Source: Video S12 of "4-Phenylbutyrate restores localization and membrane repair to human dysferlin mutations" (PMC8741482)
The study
Dysferlin is a muscle membrane protein involved in membrane repair, and its loss causes muscular dystrophy. The authors measure whether mutant dysferlins reach the plasma membrane, and test whether small molecules, including 4-phenylbutyrate (4-PBA), change this and membrane repair.

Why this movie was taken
It belongs to a set comparing wild-type and MMex38 (dysferlin L1360P) male mice given plain or 4-PBA drinking water for 48 h. This one should be wild type (+/+) on plain water; the file order leaves some chance that it is the 4-PBA wild type. Fibres from the extensor digitorum longus muscle are in medium with calcium and FM1-43 (green), a normally membrane-impermeant dye whose uptake after injury is measured. A 405 nm laser wounds the membrane; the white arrow should mark the wound site. Single confocal view, room temperature; imaging starts before wounding, frames 1.1 s apart, for about 3 min. No clock or scale bar; the bright objects outside the fibres are not identified.

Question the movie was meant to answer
Does dye enter the fibre after laser wounding, and if so where, how much and for how long?

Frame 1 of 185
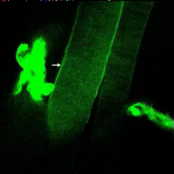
Two skeletal muscle fibres lie side by side, each a long multinucleate cell packed with contractile machinery and enclosed by a single plasma membrane, the sarcolemma. FM1-43 fluoresces strongly only when it inserts into lipid, and normally it stays in the outer leaflet. It therefore outlines both fibres as thin, continuous rims, brightest where they abut, probably because two membranes lie close together there. The dim interior signal more likely reflects dye in T-tubules, which are open to the medium, plus out-of-focus surface membrane or autofluorescence, than a leak.

The laser is about to breach the sarcolemma, probably at the arrow. A hole would let in calcium, which in muscle triggers repair, and dye, which would light up internal membranes. From other work, dysferlin, a calcium-binding C2-domain protein, helps membrane and vesicles reseal the breach. Presumed wild type, this fibre should have working dysferlin, so how far dye spreads and when its rise slows will indicate how well the barrier is restored.

For now the fibre appears intact: its rim runs unbroken past the arrow, with no focal dye beneath it. The intensely stained bodies outside may be dead cells or membrane-rich debris, with lipid freely exposed to dye; one touches the fibre below the arrow, so signal there needs caution.

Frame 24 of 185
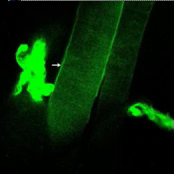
The laser has struck the fibre, which shows no burst of dye uptake. At about 5.5 s, within one frame, a small dark spot appears just inside the sarcolemma at the arrow, where about half the signal is lost, and the rim beside it dims. The pulse has probably bleached FM1-43 or destroyed stained membrane there. The spot then refills steadily, and a little over half the loss is recovered by about 25 s, perhaps because fresh dye exchanges into the bleached sarcolemma and T-tubules, or because some enters through the wound.

A large open hole should do more than refill the spot: entering dye would bind the abundant internal membranes and make a bright patch. The untreated MMex38 fibre of the same set shows this. Its similar dark spot fills within seconds and has become a bright patch by the same time. Here, some 20 s after the pulse, the spot is still darker than before and the rim can be followed past the arrow. Either the breach was small or closed quickly, as working dysferlin would favour, or the membrane was bleached without being pierced. Without a calcium readout, these frames cannot separate the two.

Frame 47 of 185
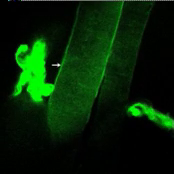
The fibre refills the bleached spot without taking up a clear excess of dye. From about 25 to 51 s the signal just beneath the sarcolemma at the arrow climbs steadily and comes close to its level before the pulse, and the rim there is as bright as before or slightly brighter. This could be fresh FM1-43 exchanging into bleached surface and T-tubule membrane, a small amount of dye entering, or both; refilling alone cannot tell them apart. A persistent large hole would already have overshot that level, as in the untreated MMex38 fibre of the same set, which has a bright patch by now. Any breach here was therefore small or soon narrowed.

The fibre's shape points the same way. Heavy calcium entry would activate the myofilaments and pull the wounded region into a local contracture, yet the edge neither puckers nor retracts. This does not exclude a brief, small influx, which the sarcoplasmic reticulum could take up while still leaving enough calcium at the membrane to trigger repair.

Faint streaks deeper in the fibre lie away from the arrow and do not spread from it, so they are more likely T-tubule or surface-fold staining than entering dye.

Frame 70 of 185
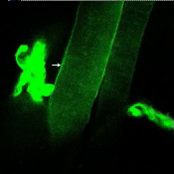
The fibre begins to gain FM1-43 at the wound site between about 51 and 76 s. The signal in and just beneath the sarcolemma at the arrow passes its level before the pulse, and by the end of the interval it has risen slightly more than in the membrane on either side. The excess is faint, only a few per cent beneath the rim, and shows as a slow trend rather than in any one frame.

This goes beyond recovery from bleaching, because simple exchange of dye should stop at the original level. The other stained membranes are brightening slightly too, so part of the gain is dye still loading everywhere, but the larger gain at the arrow points to the injury. A small residual leak, fresh membrane added at the wound, or internalised sarcolemma could each produce it. The fibre has not measurably shifted, so a change of focus or tilt is a weaker explanation.

The deeper interior does not brighten, and the edge neither puckers nor retracts. The barrier is therefore holding against rapid entry more than a minute after the pulse, as expected if working dysferlin closed most of the breach early.

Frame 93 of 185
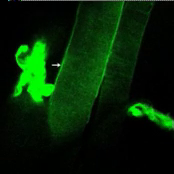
The fibre keeps accumulating a little FM1-43 at the arrow between about 76 and 101 s. The rim there is now about a fifth brighter than before the pulse, a larger gain than in the membrane on either side, and a thin zone just beneath it is about a tenth brighter. The change is slow and still hard to see in a single frame, and the fibre's core is no brighter than at the start.

The untargeted neighbour helps separate general staining from injury. Its faint crosswise streaks become slightly clearer, and the membranes where the two fibres meet brighten by about a tenth. Dye is therefore probably still equilibrating into surface folds and T-tubules of both fibres, and only the extra gain at the arrow belongs to the wound. A bright point on the target fibre's rim beyond the stained body was present before the pulse and nothing spreads inward from it, so it is probably a membrane fold or adhering debris.

The membrane at the arrow neither bulges nor retracts. A small leak or local turnover of stained membrane would fit better than a wide open hole, which in the untreated MMex38 fibre of the same set has produced a large, intense patch by this time.

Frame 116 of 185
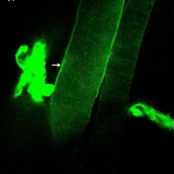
The target fibre now holds a faint but real band of FM1-43 just inside the sarcolemma at the arrow, about two minutes after the pulse. Between about 101 and 127 s this zone brightens to nearly a fifth above its level before the pulse, roughly twice the gain in the neighbouring stretches of the same membrane. It extends the slow trend of the previous minute and is centred on the arrow.

The steady, local rise suggests that dye is still entering slowly, or that stained membrane is being added or internalised around the wound. In laser-wounded endothelial cells, endocytosis near the wound begins after resealing and continues for minutes (PMC11672324), so an active repair zone can persist behind a closed membrane. An impermeant dye that merely stained the surface would not favour the wound site so strongly.

The sarcolemma remains a continuous line past the arrow and the core stays dim. The target fibre and the neighbour begin to shift slightly in the same direction, without puckering at the arrow, so slight drift is likelier than a calcium-driven contracture. Because the local rise began before this drift, tilt into focus is unlikely to explain all of it.

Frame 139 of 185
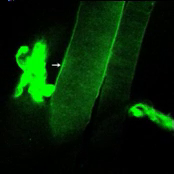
The target fibre keeps gaining FM1-43 at the arrow between about 127 and 152 s, slowly and without a burst. The band beneath the sarcolemma rises steadily to about a quarter above its level before the pulse, and the rim in front of it brightens with it. The haze can now be seen in single frames. It fades inward within roughly the outer quarter of the fibre, leaving the core unchanged.

So slow and shallow a gain suggests that a little dye is entering and being trapped by nearby internal membranes, or that the fibre is internalising stained sarcolemma. In cultured muscle cells wounded with a pore-forming toxin, injury does increase endocytosis (PMC3776555). A wide hole should instead feed an intense patch that works inward, as in the untreated MMex38 fibre of this set. Membranes elsewhere in both fibres also brighten, so part of the increase is general dye loading.

The sarcolemma remains continuous past the arrow without local contracture. The stained body and both fibres have shifted slightly, which supports drift as the cause of the small edge displacements.

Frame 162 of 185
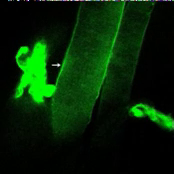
The target fibre continues to take up FM1-43 slowly at the arrow between about 152 and 177 s, nearly three minutes after the pulse. The band beneath the sarcolemma climbs to more than a third above its level before the pulse, again faster than the flanking membrane, and it is strongest directly at the arrow. It grows brighter more than it grows deeper, and the fibre's core stays dim.

The timing matters for the repair reading. In other work on wild-type fibres, repair is scored as a rapid halt of dye entry after wounding (PMC3362551). This fibre avoids the early burst but does not reach a plateau. A small residual leak would explain that, but so would membrane turnover around a resealed wound, because FM1-43 reports stained membrane wherever it ends up. Continued loading of all exposed membranes adds to the rise without any leak.

The fibre's two edges shift slightly together, as does the stained body touching it, so drift may alter how the rim is cut by the focal plane. It cannot easily explain a rise that started before the drift and stays centred on the wound. With no local contracture, the barrier is holding against large entry of calcium.

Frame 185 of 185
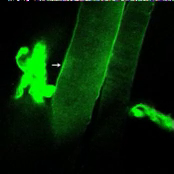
The target fibre ends the recording at about 202 s with its overall barrier intact but with a small, still growing store of FM1-43 at the arrow. Just beneath the rim the signal is about half again as bright as before the pulse, while the stretch of the same membrane nearer the stained body gains roughly a quarter. The brightened zone runs along the membrane for about half a fibre width, fades out within the outer quarter of the fibre and leaves the core almost unchanged. It has not levelled off.

The contrast with the untreated MMex38 fibre of the set is large. There the patch is intense enough to saturate, and the gain around the wound is about six times greater. The fibre from a 4-PBA-treated mutant gains about as little as this one. These are single fibres and their display settings may differ, but similar dark spots after the pulse make it less likely that this fibre merely escaped injury.

The fibre therefore probably limited its wound early, as expected with working dysferlin. The remaining slow rise may be a minor leak, endocytosed or newly added membrane at the wound, or general dye loading, and a calcium signal would be needed to prove that a hole opened and closed.

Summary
A muscle fibre depends on its sarcolemma to keep out calcium and FM1-43. After a breach, calcium entry triggers resealing, which in other work involves dysferlin, while dye that enters lights up internal membranes. Here FM1-43 outlines two adjoining fibres before wounding. At about 5.5 s the laser leaves a dark spot just inside the sarcolemma at the arrow, with about half the local signal lost. The spot refills steadily to nearly its earlier level by about 51 s, with no early burst of dye. From about 51–76 s the signal at the arrow passes that level and then rises slowly until imaging ends. By 202 s a shallow band beneath the rim is about half again as bright as at the start, and the core is almost unchanged. Membranes elsewhere in both fibres brighten as well, but less than at the arrow. No local contracture develops, and both fibres drift slightly after about 100 s. The barrier therefore holds against large entry, with a slow local gain of dye at the wound.

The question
Mostly answered for this fibre. Dye signal does increase after wounding, at the arrow and just beneath the sarcolemma, but little and slowly: near the starting level at 51 s (frame 47), about a tenth above it beneath the rim at 101 s (frame 93), a quarter at 152 s (frame 139) and nearly half at 202 s (frame 185). It stays within the outer quarter of the fibre and is still rising at the end, so its full duration is unknown. In the untreated MMex38 fibre of the same set, a similar dark spot turns into an intense patch within half a minute, and the final gain around the wound is about six times larger. Low uptake here therefore fits efficient repair better than a missed shot, though without a calcium signal a hole that opened and closed is not proven. Each condition is one fibre, display settings may differ, and this fibre's treatment group remains only probable.

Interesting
1. The dye signal at the wound keeps rising for more than three minutes instead of levelling off. It could be a small residual leak, endocytosis or membrane addition around a resealed wound, or stronger loading of disturbed membrane. In laser-wounded endothelial cells, endocytosis near the wound follows resealing (PMC11672324). Confidence in the local rise is high, in its cause low. An impermeant dye that does not bind membranes, added before or after wounding, and blocking endocytosis would separate these.

2. The dark spot takes about 45 s to refill here, but it fills within seconds in the untreated MMex38 fibre. Refilling speed may report early entry through the hole on top of exchange into bleached membrane. Confidence is moderate, from single fibres. Graded laser power with a calcium indicator would show when bleaching becomes a breach.

3. FM1-43 staining rises everywhere: the membranes shared by the two fibres brighten by about a quarter and the untargeted neighbour's interior by about a seventh. Dye is probably still equilibrating into folds and T-tubules. This could inflate uptake measured at a wound, so subtracting an unwounded stretch of membrane, or preloading until staining is stable, would test how much is injury.

